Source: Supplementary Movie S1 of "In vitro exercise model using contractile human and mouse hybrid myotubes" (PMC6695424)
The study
The authors grow multinucleated myotubes from human skeletal muscle myoblasts (HSMM), from mouse C2C12 myoblasts, or from a 1:1 mixture of the two, apply electric pulse stimulation (EPS), and compare movement and the release of muscle-derived factors.

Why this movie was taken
It is one of three movies (S1 to S3) used to evaluate movement in the three kinds of culture. The caption does not name the culture; by the order of the matching figure it is probably HSMM alone, but this is not certain. Cells had differentiated for 7–8 days. EPS was 1 Hz, 4 ms pulses, 20 V per 25 mm, for 16 h; movies were usually taken in about the last 15 min. Bright-field view, no fluorescent marker, single panel, 20X objective, CCD camera at 14.4 frames per second. The playback speed of this file is not stated, and no clock or scale bar is visible in the frames shown.

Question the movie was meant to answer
Do the myotubes in this culture move during electric pulses, and if so how much, where, and with what rhythm?

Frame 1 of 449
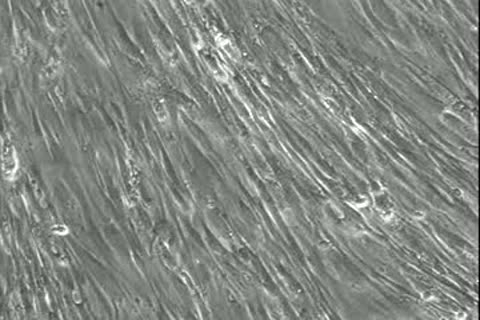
The culture is a confluent sheet of skeletal muscle cells, probably human HSMM alone, in which myoblasts have had 7–8 days to fuse into long multinucleated myotubes. The cells lie nearly parallel in dense bundles, with refractile edges marking their flanks, as expected when fusing cells align with their neighbours. Thin, unfused myoblasts probably fill some of the flatter areas, but unlabelled bright-field contrast cannot separate them reliably from slender myotubes. Small rounded, refractile bodies on the sheet are probably detached or dying cells, which may reflect long culture or hours of stimulation.

In a mature myotube, each pulse should depolarise the membrane; voltage-sensing Cav1.1 then opens RyR1, calcium leaves the sarcoplasmic reticulum, and troponin lets myosin pull on actin until SERCA pumps the calcium back. At 1 Hz there is time to relax between pulses, so a competent cell should twitch once per second. Movement therefore tests the whole chain, including sarcomere assembly and anchorage, and failure at any step would leave the cell still.

At present the sheet is intact and attached, but no sarcomere striations are resolved, and one frame cannot show whether any myotube is contracting or at rest.

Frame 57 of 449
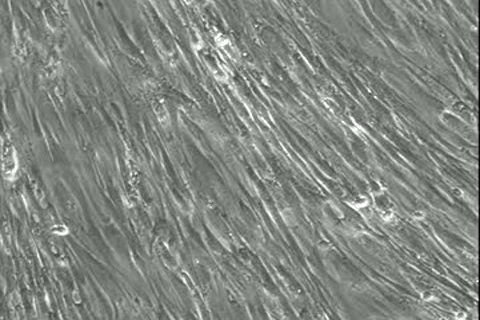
The myotubes show no clear shortening over this interval. Their refractile flanks, the granular cell clusters and the rounded bodies attached to the sheet keep their spacing, with only faint contrast changes that compression could explain. In the two companion movies of this study twitches recur every 36 frames, so if this file runs at the same pace and pulses come at 1 Hz, about 1.6 s have passed, enough for one or two pulses. A strong pull or progressive contracture should have displaced these cells and their neighbours. A very small twitch could still be missed, because the recording holds fine detail unchanged for up to about a third of a cycle at a time.

This quiet state does not show that the cells failed to depolarise. In other work, about half of stimulated human myotubes raised their calcium, yet none contracted (PMC4545874). Sparse or poorly aligned sarcomeres, or firm adhesion that makes tension almost isometric, would give the same picture, as would weak coupling between Cav1.1 and RyR1. The stillness fits HSMM but does not identify the culture.

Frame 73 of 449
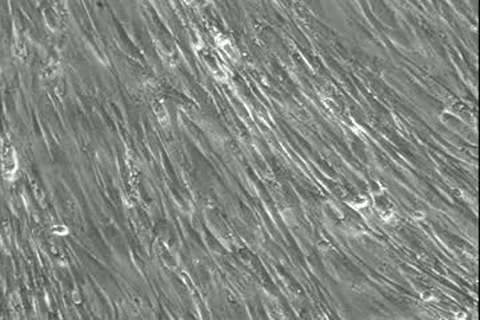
The myotubes remain still through about 0.4 of a pulse cycle, judged by the 36-frame twitch period of the companion movies. No cell flank shortens and springs back, and the rounded cells lodged among the myotubes are not tugged along the fibre axis; the slight contrast changes come with nothing more than a tiny shift of the whole sheet together.

So short a stretch need not contain a pulse. In the companion movies a contracting myotube shortens in well under a tenth of a cycle and takes roughly 0.2 to 0.6 of a cycle to relax, so a twitch of that size falling here would show as a passing shift. A much smaller twitch remains possible.

If pulses do arrive, the block probably lies in immature sarcomeres or weak calcium release, or the cells pull against firm attachments and neighbours without shortening. Bright-field cannot distinguish these, and stillness does not mean the pulses have no effect on calcium or metabolism.

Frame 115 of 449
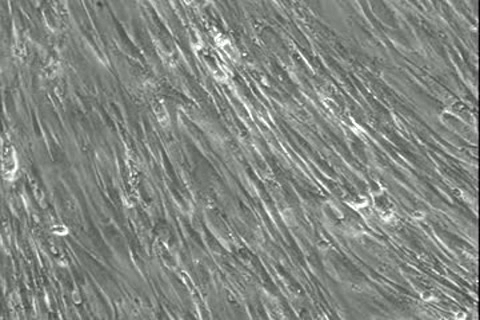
The myotubes still show no resolvable shortening across about 1.2 pulse cycles, judged by the companion movies, so at least one pulse is expected here. The flanks of the central bundle keep their course and spacing, and the refractile rounded cells at its end are not pulled along the fibre axis; the small contrast changes are no larger than image flicker.

The sheet as a whole creeps very slightly, but every part moves alike, as a drifting dish would. Slow contracture, in which poorly cleared calcium keeps myosin cycling, should instead draw cells toward one another, and their spacing does not change. The sheet stays attached, so the pulses cause no visible detachment here. Weak force from immature sarcomeres, poor calcium release, or nearly isometric tension against firm attachments all remain possible, and a very small twitch cannot be excluded.

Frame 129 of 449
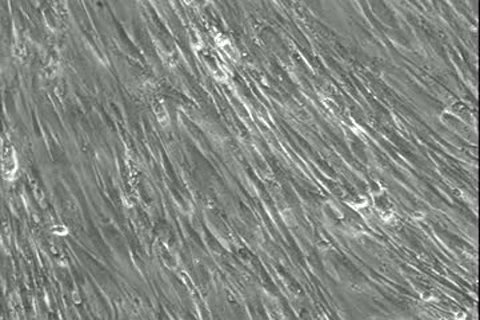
The myotubes again stay at constant length across about 0.4 of a pulse cycle, judged by the companion movies. The paired flanks of the central bundle keep their curvature and spacing throughout, and the rounded cells at its lower end are neither pulled along the fibre axis nor released. Any movement is below what this view resolves; so short a stretch cannot by itself test for a 1 Hz rhythm.

The neighbouring cells give a further clue: a myotube pulling nearly isometrically between firm ends would probably still tug or bend softer tissue beside it, and none of that tissue visibly moves. This tilts the explanation slightly toward little force, from sparse sarcomeres or weak calcium release, although a stiff, confluent sheet could also hide small forces. Whether each pulse still raises calcium cannot be seen without an indicator.

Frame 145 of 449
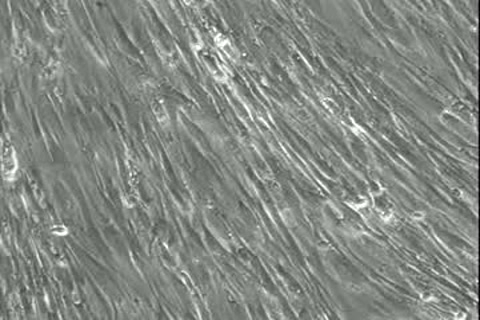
The myotubes again pass about 0.4 of an expected pulse cycle, judged by the companion movies, without a resolvable twitch. The refractile junction in the bundle and the rounded cells further along it keep their spacing throughout; the slight change of fine texture at the end is probably compression, and the sheet shifts a little as one block.

Field stimulation should reach all these myotubes at nearly the same moment, so even weak twitches in parallel neighbours could add up and shift the bundle together. No bundle moves relative to the rest of the sheet, which is consistent with low force, although balanced pulling between well-anchored neighbours could also cancel it.

Another possibility is fatigue: if this was filmed near the end of the 16 h stimulation, myotubes that once twitched may have run down their calcium release or energy supply. Fatigue is not inevitable, because in other work human myotubes on fibroblast feeders still twitched vigorously at the end of 24 h of the same pulses, given with rest breaks (PMC8776910). This movie alone cannot separate it from sarcomeres that never matured.

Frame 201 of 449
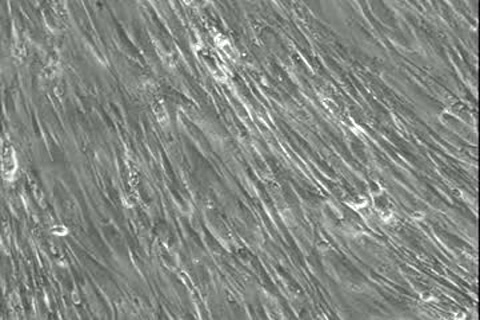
The myotubes still hold their length, now across about 1.6 pulse cycles, judged by the companion movies, so one or two pulses are expected. The paired flanks of the central bundle, the refractile junction beside it and the rounded cells at its end keep their spacing. Fine texture changes as the picture is refreshed, without any part of the bundle moving relative to the rest, which supports compression as its cause.

Fine detail is refreshed here at several different phases of the cycle, never more than about 0.3 of a cycle apart. A twitch like those of the companion movies would therefore have been caught at least once; a much smaller one could escape within so short a stretch.

Low force or near-isometric tension remains likely, but the cause, whether immature sarcomeres, weak calcium release or fatigue, stays open. So few pulses cannot exclude myotubes that respond only occasionally.

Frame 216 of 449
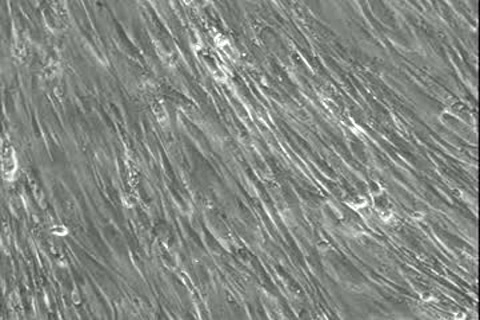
The myotubes stay at constant length through about 0.4 of a pulse cycle, judged by the companion movies. In the bundle beside the refractile junction, the cell flanks keep their course. The rounded cells further along hold their spacing, and the slight differences in fine texture do not travel along the fibre axis.

The sheet has also shown no spontaneous twitching out of step with the pulses, which some well-matured cultured myotubes show in other work (PMC5760720). Human myotubes usually lack it: even those able to follow pulses did not twitch unpaced in one study (PMC8776910), so its absence says little about their capacity. The missing paced movement is the more telling sign, and fits weak contraction from immature sarcomeres or calcium release, with fatigue and near-isometric tension not excluded.

Visible shortening is also not needed for every response to stimulation: depolarisation and a modest calcium rise could still alter metabolism or the secretion of muscle-derived factors. Stillness here therefore says nothing direct about that release.

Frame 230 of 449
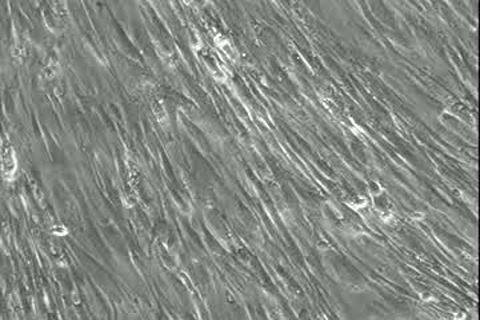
The myotubes again keep their length across about 0.4 of a pulse cycle, judged by the companion movies. The refractile junction in the bundle, the rounded cells beyond it and the looped cell edge nearer the margin hold their spacing throughout, and the faint differences in texture do not travel along the fibre axis.

About halfway through the movie, the cells have now had time for some six pulses, with no resolvable twitch and no gradual shortening. A culture with low visible contractile force, probably from immature sarcomeres, weak calcium release or firm adhesion, remains the simplest reading, with fatigue still open. Nothing in the movie marks each pulse. The twitching companion cultures suggest that the set-up could deliver effective pulses, but stillness alone cannot confirm that every pulse depolarised these cells.

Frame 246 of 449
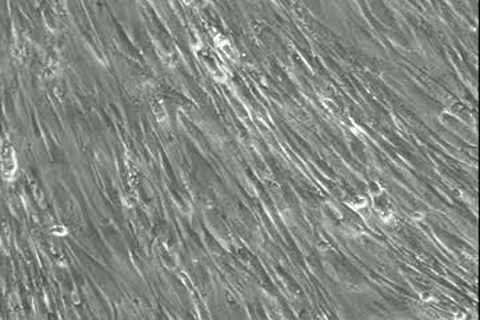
The myotubes still show no resolvable shortening across about 0.4 of a pulse cycle, judged by the companion movies. In the central bundle, the paired flanks, the refractile junction and the rounded cells at the end keep their spacing, and the faint texture changes do not travel along the fibre axis.

Cell orientation could in principle contribute. Long cells are generally depolarised more easily when they lie along an electric field than across it, because the voltage difference builds up over their length. The field direction is not known here, but the myotubes fan out modestly, some bundles lying at a clear angle to others, and none of them moves. Poor alignment with the field is therefore not an obvious explanation, although the spread is too small to exclude it. Weak contractile machinery or calcium release remains the likelier cause, and this interval does not separate the two.

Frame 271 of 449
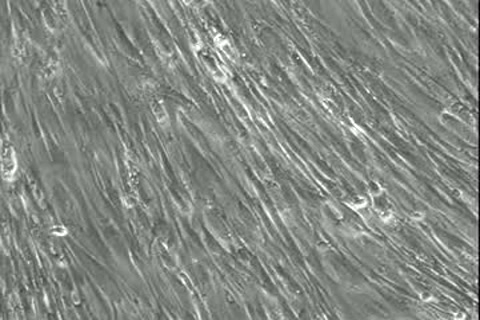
The myotubes still hold their length, here across about 0.7 of a pulse cycle, judged by the companion movies. At the lower end of the central bundle, the cluster of rounded cells and the thin cell edge running beneath it keep their spacing, and their slight brightness changes are no larger than flicker.

That thin edge adds a little evidence. If the bundle shortened toward it or pulled away from it, so slender a structure should slacken and bend, or straighten, and it does neither. The rounded cells beside it also neither bleb nor detach, so the pulses cause no visible acute damage in this short time.

Low contractile force, probably from immature sarcomeres or weak calcium release, remains the simplest reading. Fatigue, near-isometric tension and pulses that fail to excite these cells are still not excluded.

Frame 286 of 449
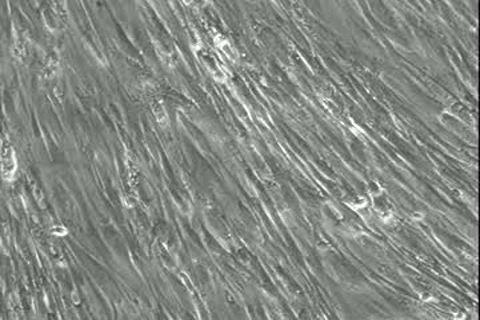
The myotubes again keep their length over about 0.4 of a pulse cycle, judged by the companion movies. The paired flanks of the central bundle hold their curve between the cluster of refractile cells at one end and the rounded cells at the other. The refractile junction in the neighbouring bundle stays in register with them, and fine texture sharpens slightly without moving along the fibre axis.

Local shortening is another way force could hide: if only a few sarcomere-rich stretches contracted, they would lengthen weaker stretches of the same myotube while its ends stayed fixed. Features partway along the bundle should then slide past their neighbours, and none visibly does. A strong internal twitch between fixed ends is therefore not seen here, though small isometric tension is not excluded and this short stretch may hold no pulse. Low force remains the simplest reading, with its cause unresolved.

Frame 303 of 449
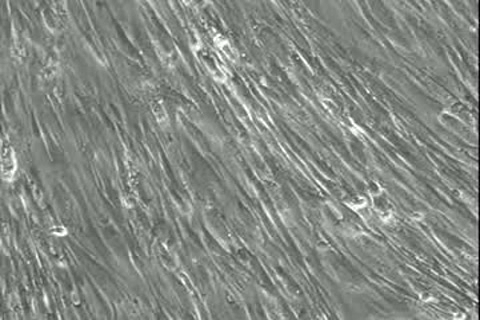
The myotubes still hold their length, through about half a pulse cycle, judged by the companion movies. Away from the central bundle, in the flatter part of the sheet, the column of granular cell material, the refractile rounded cell and the thin cell edges between them keep their shape and spacing; their faint texture changes do not travel along the fibre axis.

This region extends the test beyond the densest bundles. Its flat cells are probably a mix of unfused myoblasts, which lack the sarcomeres to twitch, and thin myotubes. Even cells that cannot contract would be dragged by a strong neighbour, and a loosely held rounded cell should rock with them, but neither happens. Low force across the sheet remains the simplest reading. Immature sarcomeres, weak calcium release, fatigue and ineffective pulses still cannot be told apart, and small isometric tension is not excluded.

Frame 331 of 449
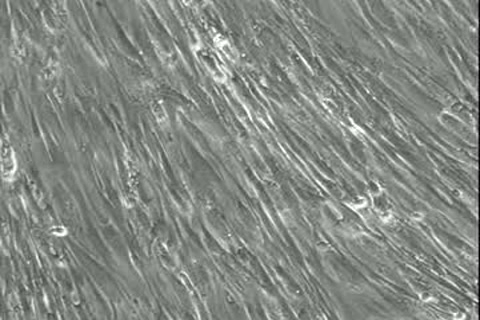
The myotubes still keep their length, now across about 0.8 of a pulse cycle, judged by the companion movies. Beside the central bundle, the edges of a broad, flat cell area, the small granular cell and the neighbouring bundle flanks keep their spacing. Those edges look crisper by the end without shifting against one another, which fits compression rather than stretch.

This flat area, probably a thin myoblast or a spread myotube, lies between bundles on both sides. If either bundle shortened, it should shear or wrinkle the area, but no such deformation appears. Fine detail is refreshed only a few times in this stretch, so it adds little against a very small twitch. Low force remains the simplest reading, with immature sarcomeres, weak calcium release, fatigue and ineffective pulses still unresolved.

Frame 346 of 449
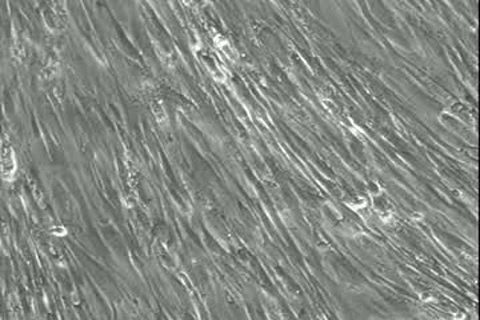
The myotubes again keep their length over about 0.4 of a pulse cycle, judged by the companion movies. The paired flanks of the central bundle, the refractile junction beside it and the ring-shaped and rounded cells at its end hold their spacing, while fine texture sharpens without shifting along the fibre axis.

The pacing itself may contribute. In other work, calcium in stimulated human myotubes fell slowly, with a time constant of about 0.9 s against 0.15 s in adult fibres (PMC4545874), so at 1 Hz some calcium could carry over between pulses. Even so, those myotubes did not contract, which suggests that calcium alone is not enough without working sarcomeres. Faster trains let calcium and force summate further, and weak myotubes might then shorten visibly. The finding here is therefore low visible twitch force at this pacing; immature sarcomeres, weak calcium release, fatigue, near-isometric tension and ineffective pulses remain unresolved.

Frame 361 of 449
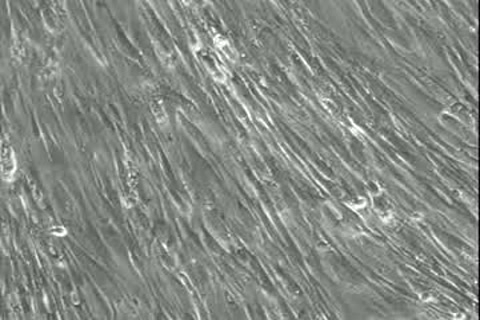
The myotubes keep their length through about 0.4 of a pulse cycle, judged by the companion movies. The refractile junction, the ring-shaped and rounded cells at the end of the central bundle and the looped cell edge near the margin hold their spacing. Fine texture softens slightly at the end without any shift along the fibre axis. Little fine detail is refreshed in this stretch, so it adds only modestly to the case for low visible force.

One way pulses could be ineffective is through the membrane itself. Myotubes cultured without nerve can rest at a shallow potential, about -40 to -20 mV in untrained C2C12 myotubes in one study (PMC4650824), and such depolarisation would be expected to inactivate sodium channels and make action potentials harder to trigger. If that applies here, Cav1.1 might be only weakly activated, but stillness alone cannot separate this from immature sarcomeres, weak calcium release, fatigue or near-isometric tension.

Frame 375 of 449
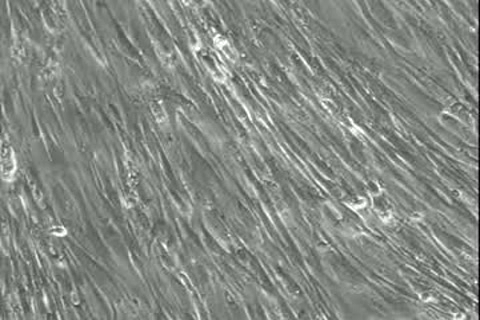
The myotubes still hold their length through about 0.4 of a pulse cycle, judged by the companion movies. The refractile junction, the ring-shaped and rounded cells at the end of the central bundle and the looped cell edge near the margin keep their spacing, and the slight sharpening of texture does not travel along the fibre axis.

This is a weak test for small movements, because fine detail stays frozen until the end of the stretch; only a large twitch would break through. In other work, human myotubes clear calcium about six times more slowly than adult fibres and hold little SERCA (PMC4545874), so a twitch, once started, should relax slowly and be easier to catch. Low visible twitch force remains the simplest reading, but its cause, including ineffective pulses or near-isometric tension, is still unresolved.

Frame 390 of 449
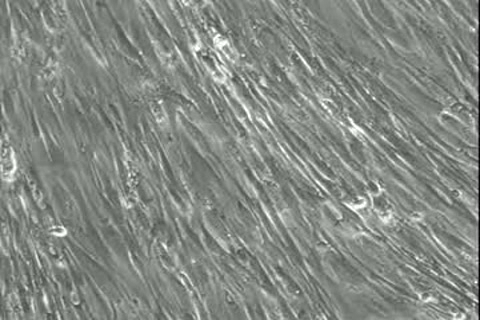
The myotubes again keep their length through about 0.4 of a pulse cycle, judged by the companion movies. The refractile junction, the ring-shaped and rounded cells at the end of the central bundle and the looped cell edge near the margin hold their spacing at every moment compared. Fine texture sharpens slightly at the end without moving along the fibre axis.

This adds repetition rather than a new kind of evidence: visible twitch force stays low. The most useful biological control lies in the study's other two movies. One culture twitches in patches and the other across nearly the whole field, both once every 36 frames, so failed pulse delivery becomes a less likely explanation here. Attention shifts to these cells' own excitability, calcium release, sarcomeres or anchorage, although each dish was stimulated separately and stillness alone cannot show which step limits them.

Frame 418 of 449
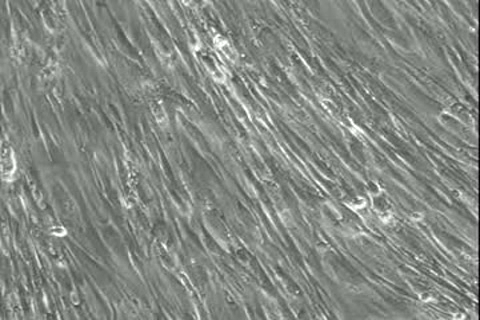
The myotubes still do not visibly shorten, now across about 0.8 of a pulse cycle, judged by the companion movies. Around the end of the central bundle, the ring-shaped and rounded cells, the thin edge beneath them and the refractile junction keep their spacing, and fine texture sharpens without moving along the fibre axis.

The surface beneath the cells may link two of the open explanations. In other work, human myotubes alone lay flat and firmly attached and contracted minimally under the same pulses, whereas on a layer of fibroblasts they were rounder, twitched clearly and often built sarcomeres (PMC8776910). If the cells here are HSMM on a bare dish, weak sarcomeres and firm anchorage could act together. Stillness cannot test this, and excitability, calcium release, fatigue and pulse delivery remain unresolved.

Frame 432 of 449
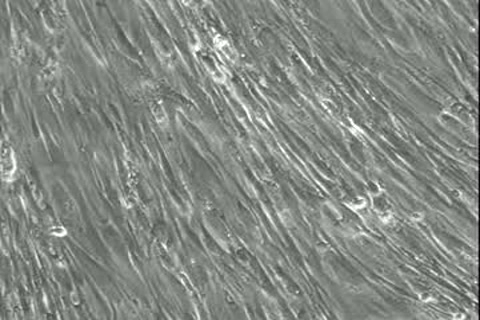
The myotubes again keep their length through about 0.4 of a pulse cycle, judged by the companion movies. The refractile junction, the ring-shaped and rounded cells at the end of the central bundle and the looped cell edge near the margin hold their spacing, and the faint texture changes do not travel along the fibre axis. Fine detail is refreshed only once early in this stretch, so it is a weak test for a very small twitch.

The sheet has now had time for about 12 pulses without visible shortening. Myotubes in one dish usually differ in maturity, as in the companion culture that twitches only in patches, so fatigue alone would probably spare a few twitching cells. Their absence fits a limit shared across the sheet, such as immature sarcomeres, weak calcium release, low excitability or firm anchorage, with ineffective pulses less likely. It does not exclude fatigue, because a dozen seconds of stillness reveals nothing about earlier hours of stimulation.

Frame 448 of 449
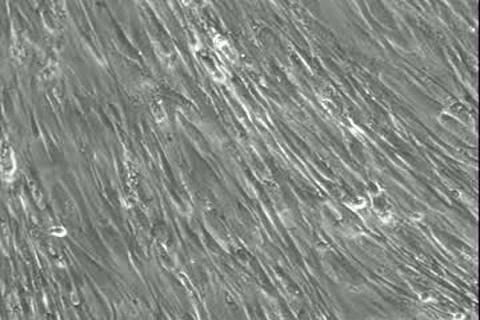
The myotubes end the movie as they began, holding their length through a last 0.4 of a pulse cycle, judged by the companion movies. Around the end of the central bundle, the ring-shaped and rounded cells, the thin edge beneath them and the refractile junction keep their spacing, and the small texture changes do not travel along the fibre axis.

For the movie's question, this culture shows no resolvable movement and therefore no measurable rhythm, over time for about 12 pulses. Averaged over all those cycles, no region moves in step with the pulses by more than about 0.02% of the field width, whereas the strongest regions of the companion cultures move by 0.3 to 0.4%. The sheet also stays attached, without contracture or visible acute damage. That fits HSMM myotubes alone, which contracted minimally under the same pulses in other work (PMC8776910), but does not prove the culture's identity. Immature sarcomeres, weak calcium release and firm anchorage probably limit visible twitch force; low excitability and fatigue remain possible, and ineffective pulses less likely. Calcium imaging and sarcomere staining would help separate these.

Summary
The sheet consists of aligned muscle cells, probably human, differentiated for 7–8 days into myotubes alongside some probable unfused myoblasts. In a competent myotube, each pulse should depolarise the membrane, release calcium through Cav1.1–RyR1 coupling and let myosin shorten the sarcomeres before SERCA clears the calcium. At 1 Hz that should give one twitch per second.

The companion movies set the pace: their cultures twitch once every 36 frames, so this movie spans about 12 pulses, or 12 s at 1 Hz, if it runs at the same pace. Over that time the myotubes show no resolvable twitch, wave or contracture, and the sheet stays attached from frame 1 to frame 448. The whole field does creep steadily, by about 0.5% of its width, but every part moves alike and the spacing between cells is kept. This is drift of the dish or stage, not shortening. Visible twitch force is low. Immature sarcomeres, weak calcium release, firm adhesion or poor excitability could explain this, as could fatigue; ineffective pulses are less likely because the companion cultures respond.

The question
Largely answered. These myotubes show no resolvable pulse-linked movement, so no amplitude, active region or rhythm can be given. With the drift removed and all cycles averaged, no region moves repeatably with the pulses; what remains is at most about 0.02% of the field width. Rhythmic movement of about 0.04% along the fibres would probably have been detected. By contrast, one companion culture twitches in patches by up to about 0.3% of the field width, shortening quickly and relaxing over roughly 0.6 s, and the other twitches across nearly the whole field by up to about 0.4%, mostly relaxing within about 0.2 s. A still smaller movement remains possible, because this compressed recording refreshes fine detail only every few tenths of a second at times. The result fits HSMM alone: in other work these cells lay flat, adhered firmly and contracted minimally under the same pulses, but twitched on fibroblast feeders (PMC8776910). In another study about half of stimulated human myotubes raised calcium, yet none contracted (PMC4545874). None of this proves the culture's identity or shows which step fails here.

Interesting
First, the ring-shaped cell at the end of the central bundle changes outline gradually, its open, shallow rim becoming rounder and more enclosed, most clearly after about frame 290. The change remains when drift is removed. It may be rounding up, moving its membrane or dying, though focus and compression could contribute. Confidence is moderate for the change and low for its cause; viability dyes and longer, uncompressed recordings would test it.

Second, a small refractile granule in the flatter sheet creeps steadily relative to the cells, by about 0.7% of the field width over the movie, without any pulse rhythm. It could be a vesicle carried inside a living cell or a loose particle on the surface. Confidence is moderate for the motion and low for its identity; a membrane or lysosome dye would separate the two, and depolymerising microtubules would test for active transport.

Third, neighbouring bundles fan out at different angles, which probably reflects local cell alignment before or during fusion. Confidence is high for the pattern and low for its history. Live imaging from seeding would test its origin, and rotating the field would test whether angle affects excitation.

